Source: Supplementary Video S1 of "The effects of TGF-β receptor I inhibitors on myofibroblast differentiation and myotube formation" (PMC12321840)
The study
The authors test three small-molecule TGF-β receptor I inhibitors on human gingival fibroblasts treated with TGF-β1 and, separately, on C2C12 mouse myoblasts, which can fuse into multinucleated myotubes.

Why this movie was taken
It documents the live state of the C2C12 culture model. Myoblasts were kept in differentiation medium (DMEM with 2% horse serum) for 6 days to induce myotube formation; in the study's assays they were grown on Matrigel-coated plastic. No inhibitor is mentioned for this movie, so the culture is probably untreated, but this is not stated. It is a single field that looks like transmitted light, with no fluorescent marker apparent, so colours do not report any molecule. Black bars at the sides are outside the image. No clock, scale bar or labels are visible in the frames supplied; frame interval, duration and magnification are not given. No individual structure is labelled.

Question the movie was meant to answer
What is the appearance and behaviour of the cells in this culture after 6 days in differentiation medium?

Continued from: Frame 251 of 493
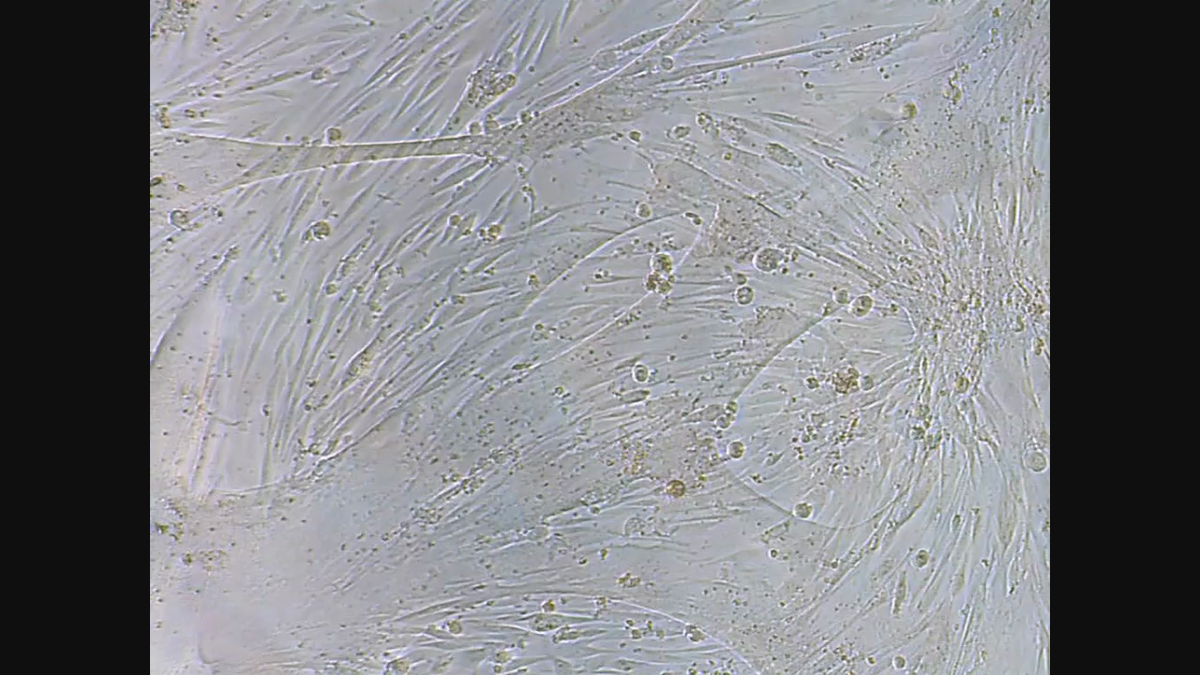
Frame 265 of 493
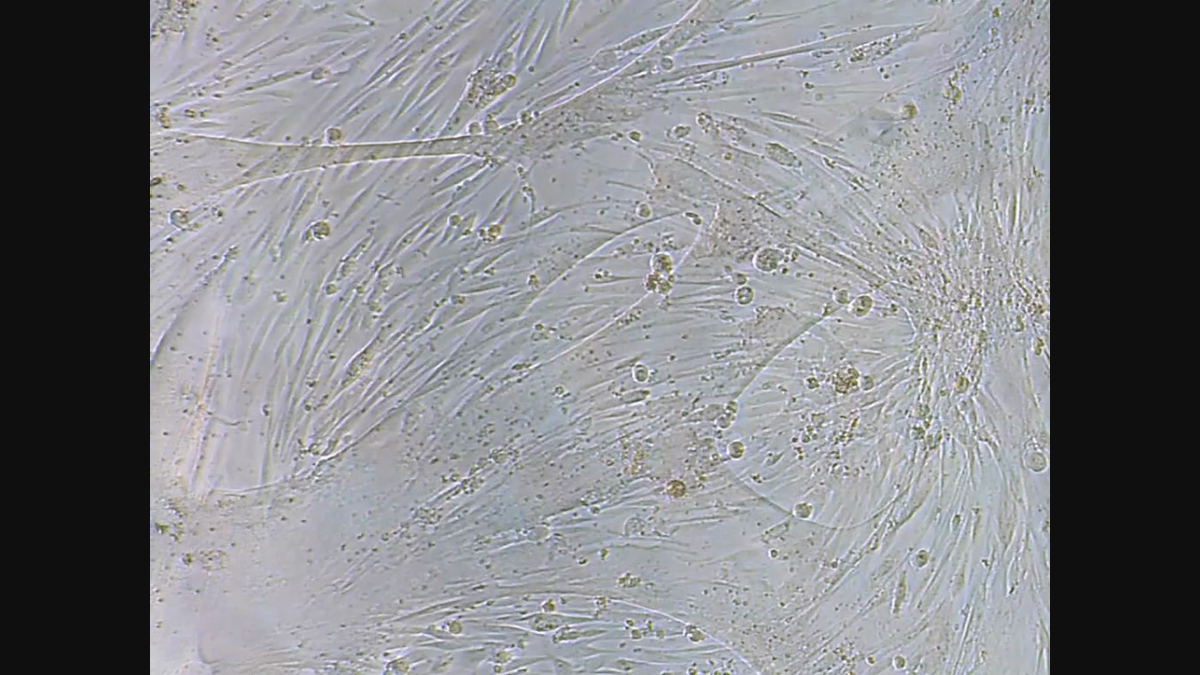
The contractile tissue relaxes fully, rests briefly and beats once more, starting near frame 261; by frame 265 it has let go of about half of that shortening. The junction of the branched probable myotube and the small round cells on it again move toward the granule-rich fan and back.

The fan is a place where force is made rather than a passive anchor. Its granules converge from several sides during a beat, and both the thick process and the upper branch are pulled toward it. The middle of the thick process scarcely moves while its end at the fan is drawn in by about a twentieth of a round cell's width, so the process is slightly stretched, like a tether. The fan is therefore probably a broad, flat contractile part of a myotube; whether its cytoplasm is continuous with the process still needs nuclei and membranes to settle.

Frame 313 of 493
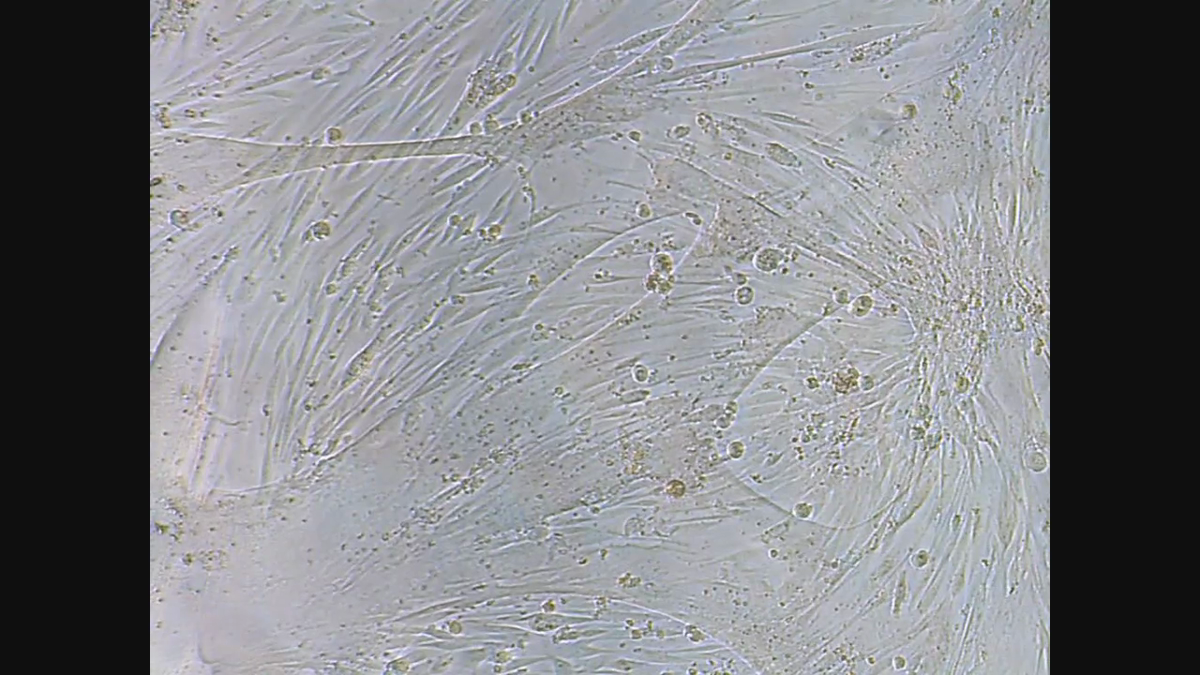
The contractile tissue beats four times, near frames 274, 283, 293 and 310, and is still strongly shortened at frame 313. The fan and both granular patches pull together after each pause, short or long.

Just below the fan, the smooth patch with few granules is tugged too. The thin strand of small round bodies along its side and the sparse granules beside it shift toward the fan in each beat, and then return. Debris on bare plastic would stay still, so at least this part of the patch is probably a thin, spread cell or matrix joined to the fan rather than an open gap.

A round cell among the slender cells radiating from the dense focus pushes out a clear, rounded lobe over this interval while its dark contents stay to one side. This looks like a bleb, which could mean early death or only a surface released from tension. No migration or fusion is visible.

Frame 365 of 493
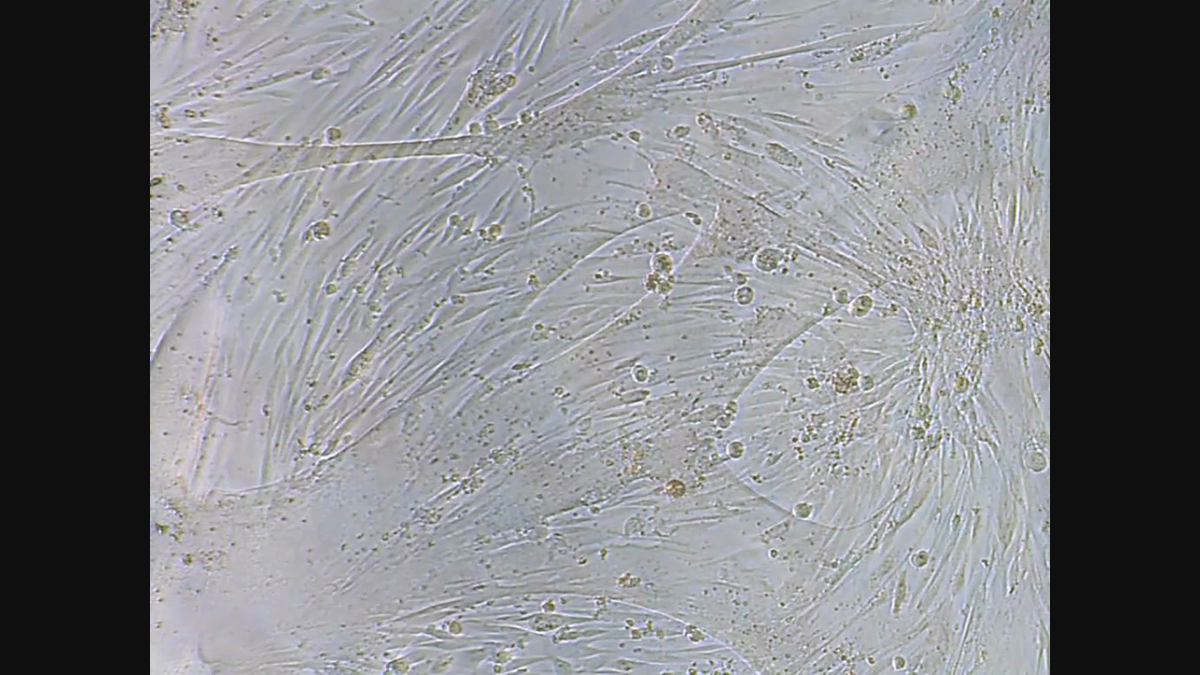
The contractile tissue beats five times, near frames 319, 330, 341, 353 and 362, and is shortened again at frame 365. In the central sheet, the lower curved edge and its clustered round cells are pulled with each beat, and so is the lone round cell below them, while the slender cells between the edges hardly move.

The granules in the broad, flat area below the lower edge shift together as a group and then return, with none seen travelling along a cell. They therefore ride on, or lie inside, the contracting layer, which seems to extend across this granular area. Movement shared by neighbouring granules is contraction, not motor-driven transport; any such transport is too slow or small to resolve here.

The clear lobe on the round cell near the dense focus grows larger. No migration or fusion is visible.

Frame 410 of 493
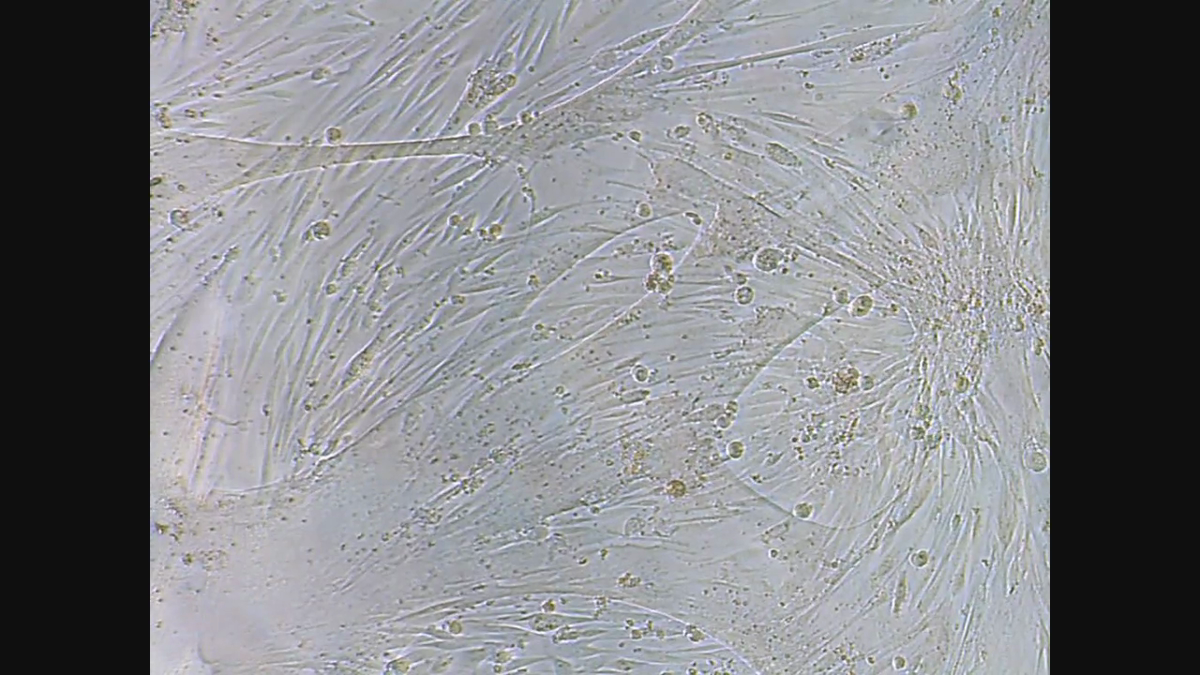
The contractile tissue beats three times, near frames 380, 396 and 403, and is partly relaxed at frame 410. The pauses between them differ more than twofold, yet the fan and the two granular patches still pull together. Varying pauses with matched timing point to an irregular trigger shared by all three rather than separate local rhythms.

The pace also hints at the time scale. If the movie plays at ordinary video rate, which is a guess, beats come about twice a second or slightly faster and the recording spans some seconds. Visible growth of the clear lobe on the round cell near the dense focus fits that, since bleb growth in other cells takes seconds. Myoblast migration and fusion take minutes to hours elsewhere, so their absence says nothing about whether differentiation has stopped. The clustered round cells on the lower central edge show no blebs and only ride with the pulls.

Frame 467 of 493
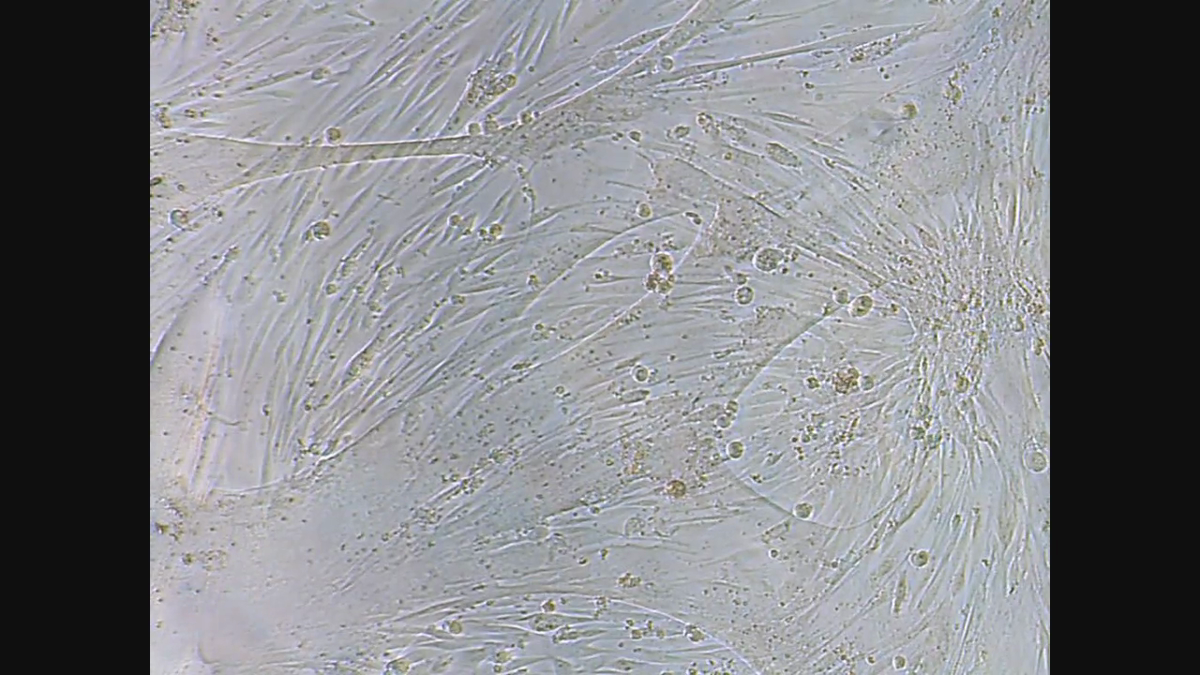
The contractile tissue beats five times, near frames 413, 423, 437, 448 and 459, and is almost relaxed at frame 467. Along the curved edge near the dense focus, the attached round cells beside the central granular patch are pulled toward that patch with each beat, while the radial cells on the other side of the edge stay still.

The granule-rich patch beside the dark round cell moves more than any other part measured, by roughly a fourteenth of that cell's width, and the dark cell is carried with it. This fits a broad, living contractile sheet with granular cytoplasm better than remains of a dead cell, although debris stuck on top of such a sheet would move too. The dark cell itself shows no blebbing or break-up, whereas the round cell with the clear lobe keeps it.

The size of the pull has not declined, so neither fatigue nor loss of attachment is evident. No migration or fusion is visible.

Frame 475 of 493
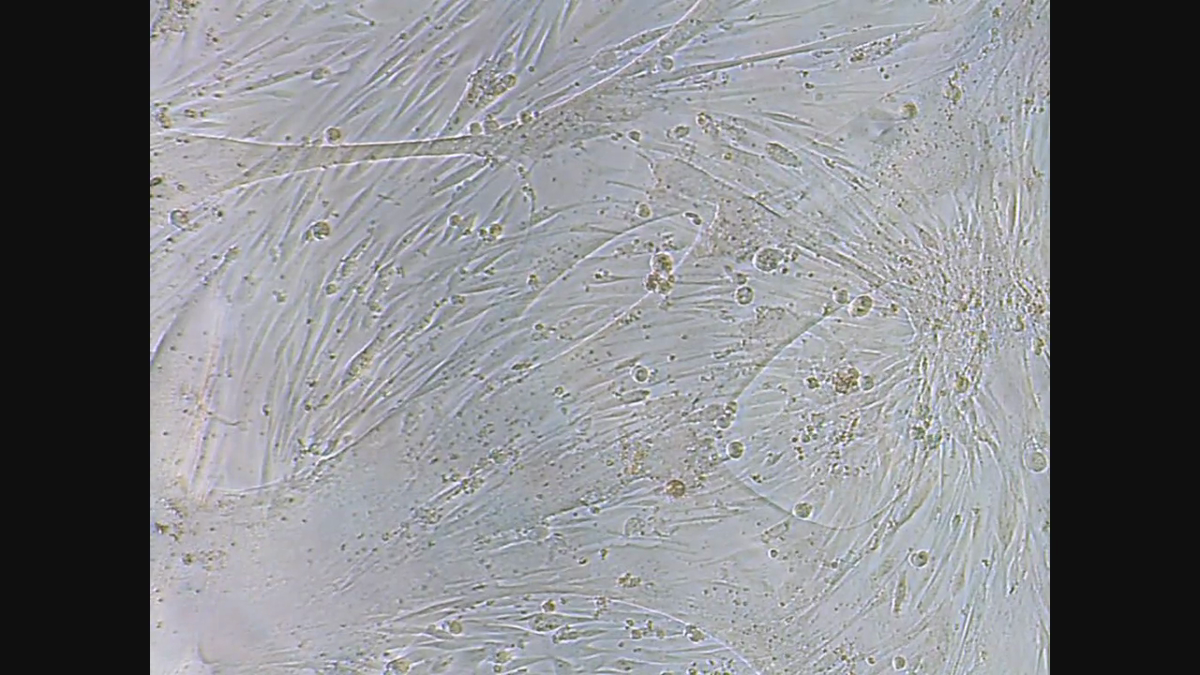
The contractile tissue begins another beat near frame 471 and is still close to fully shortened at frame 475. The central granular patch and the dark round cell beside it move together toward the middle of the granular territory, the round cells along the nearby curved edge follow, and the fan at the end of the branched probable myotube pulls in at the same time.

Most of the pull is complete within two or three frames, and the shortened state is then held. Such speed fits a twitch set off by membrane excitation better than slow actomyosin tension in unfused cells, which usually changes over minutes. Blocking excitation or calcium release, or imaging calcium, would test this. The radial cells inside the curved edge do not move, and no migration or fusion is visible.

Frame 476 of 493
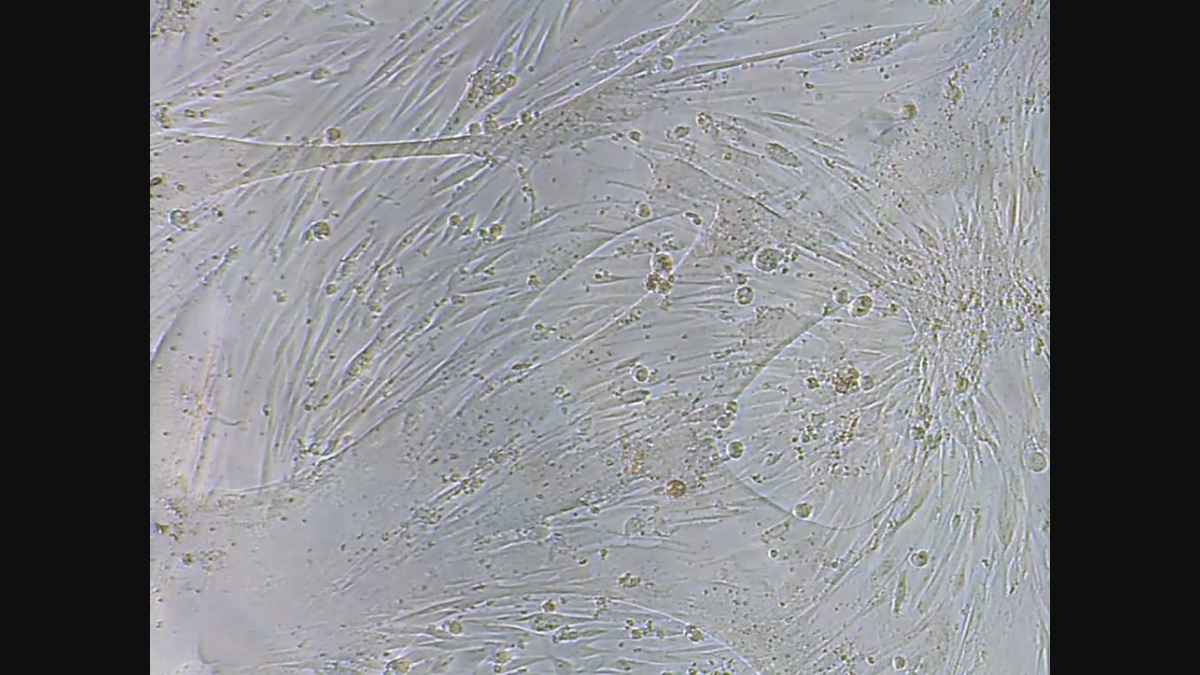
The contractile tissue starts to relax in this single-frame step: the fan and both granular patches slip part of the way back from the shortened position they held at frame 475. The picture also becomes slightly darker and crisper at this step, an imaging or encoding change that makes the exact distance uncertain, but the return fits the end of the beat that began near frame 471.

At the far edge of the sheet from the dense focus, the slender cells still end at the same points along a curved boundary, and the granules and short thread beside them stay in place. That margin could belong to a broad, thin cell, an overlapping layer or the sheet itself. It lies outside the beating territory and gets almost none of the pull even during full shortening, so contraction is not peeling the sheet there.

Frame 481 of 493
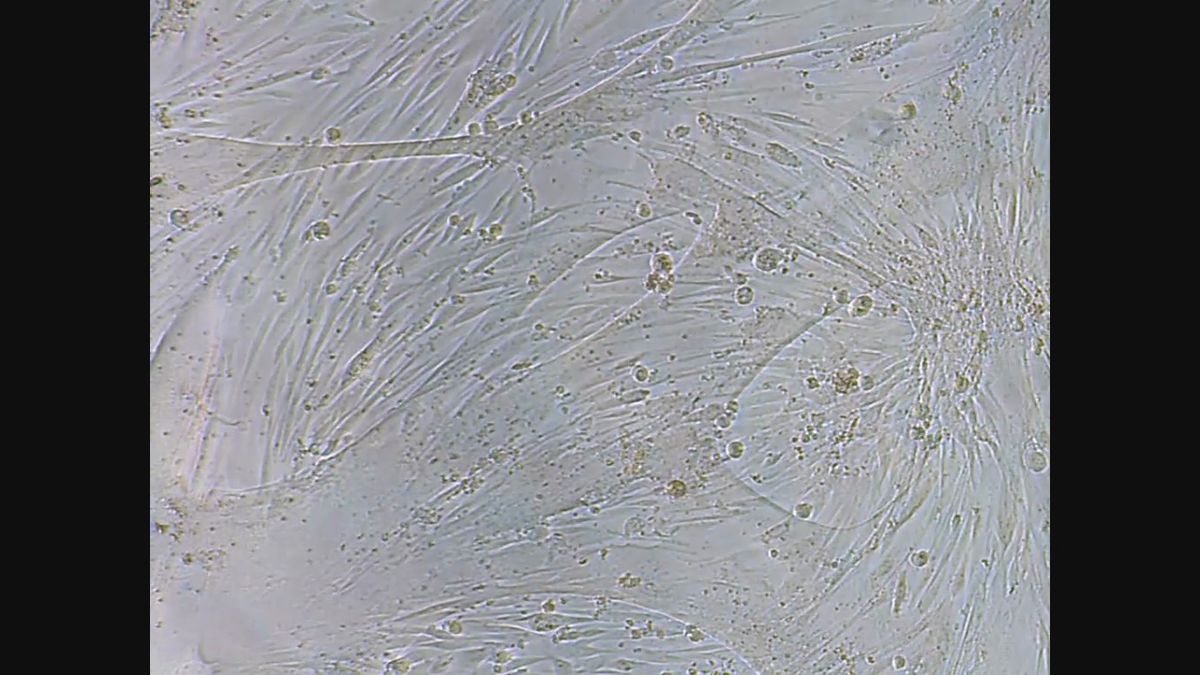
The contractile tissue completes its relaxation over these few frames and comes to rest, with no new beat. The patch just above the dense focus and the fan slide back to their resting places, while a straight, thick bundle running into the focus, either a myotube or several aligned cells, shifts only slightly. The large vacuole-filled round cell beside it and the paired round cells stay nearly still.

The slender cells radiate from this focus much like an aster, where neighbouring directions of alignment cannot be reconciled. In other work, C2C12 myoblasts confined so that they form such a pattern build up compressive stress at its centre, pile into mounds and differentiate there. Something similar may have made this focus crowded, but its core is not among the parts that beat; the contraction centre lies beside it. Cells gathered around an attached clump could look the same, and lack of beating does not show that the core is undifferentiated.

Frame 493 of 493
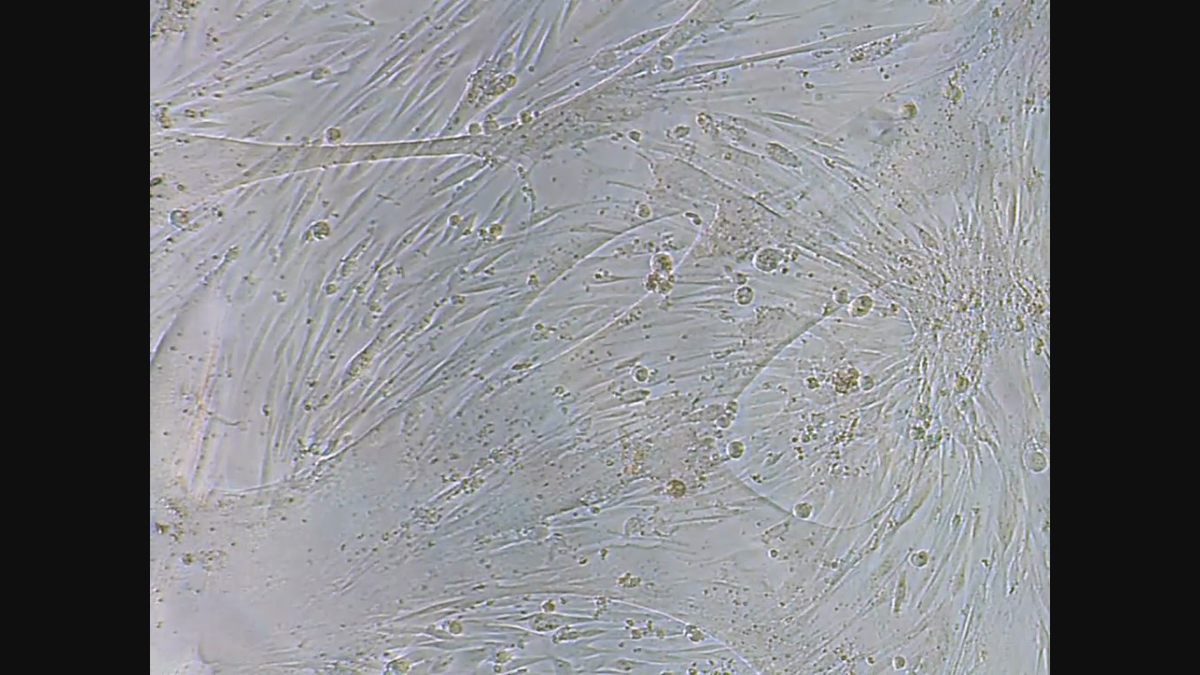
The culture ends the movie still beating: a last pull starts near frame 488 and is about half relaxed at frame 493. The fan, the central granular patch and the patch above the dense focus shorten together once more, and the clustered round cells on the lower central edge are tugged with them. Video compression can suppress very small movements, so cells that look motionless may still move faintly.

For the question asked, the movie shows a crowded, locally aligned sheet with at least one probable myotube, many thin cells that are probably unfused, and scattered round cells, one of which has put out a clear lobe. Part of the culture contracts spontaneously and in step, so some cells have matured far enough to shorten, while much of the sheet does not. That fits advanced but uneven differentiation after six days in low serum. With no comparison culture, the movie cannot show how TGF-β signalling or its inhibition affects this.

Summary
C2C12 myoblasts placed in low serum can leave the cell cycle, align and fuse into multinucleated myotubes, which elsewhere assemble sarcomeres and may twitch. This six-day culture looks partly differentiated. Slender cells form locally parallel arrays, some converging on a dense focus. One thick, branched process in the upper part of the field is probably a myotube, although its nuclei are not resolved.

The culture contracts throughout. About 41 small beats occur between frames 1 and 493, 7 to 21 frames apart (mean about 12). Each rises within one to three frames, stays more than half shortened for about five and relaxes more slowly. Three regions draw inward almost together: the granule-rich fan at the end of the branched process, a granular area in the central sheet and a patch just above the dense focus. The largest shifts are only about a fourteenth of a round cell's width. The focus itself and many slender cells hardly move. No migration, fusion or peeling is visible.

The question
The movie answers the question largely. For appearance, it reveals a crowded, aligned sheet with at least one probable myotube, many thin cells that are probably unfused, and scattered round cells. Curved edges are probably margins of flat contractile layers in places, so fusion cannot be quantified.

For behaviour, part of the culture twitches spontaneously, irregularly and in step, with no decline in size (frames 199–202 and 308–312 show clear pulls after long rests). Some cells therefore have working contractile machinery. In other C2C12 cultures a few myotubes contract unstimulated by day 5 (PMC3534077), though robust contraction is rare under conventional conditions (PMC4650824). The real beat rate is unknown; at ordinary video rate, a guess, it would be two to two and a half per second. The movie does not show whether fusion continues, what triggers the beats, or how TGF-β signalling affects either.

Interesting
The three regions beat together although much of the tissue between them is still. They may be broad parts of one branched myotube, or separate myotubes that are electrically coupled; recordings from cultured rat myotubes left the same two choices (PMC5095645). Mechanical triggering or an outside stimulus is less likely but not excluded. Calcium imaging, gap-junction block and labelled nuclei and membranes would separate these.

The fan seems to pull the thick process rather than the reverse: the end of the process is drawn in while its middle stays almost still. The most obvious myotube may therefore act partly as a tether, and the flat, granular areas may be the stronger contractile parts. Myosin heavy chain and α-actinin staining with traction measurements would test this. The aster-like dense focus, which elsewhere favours differentiation, does not itself beat.

A round cell near the focus pushes out a clear lobe from about frame 250 onward. It may be a bleb of a dying cell, or a surface change in a loosely attached living one. Annexin V and cleaved caspase-3 labelling, followed over hours, would help.

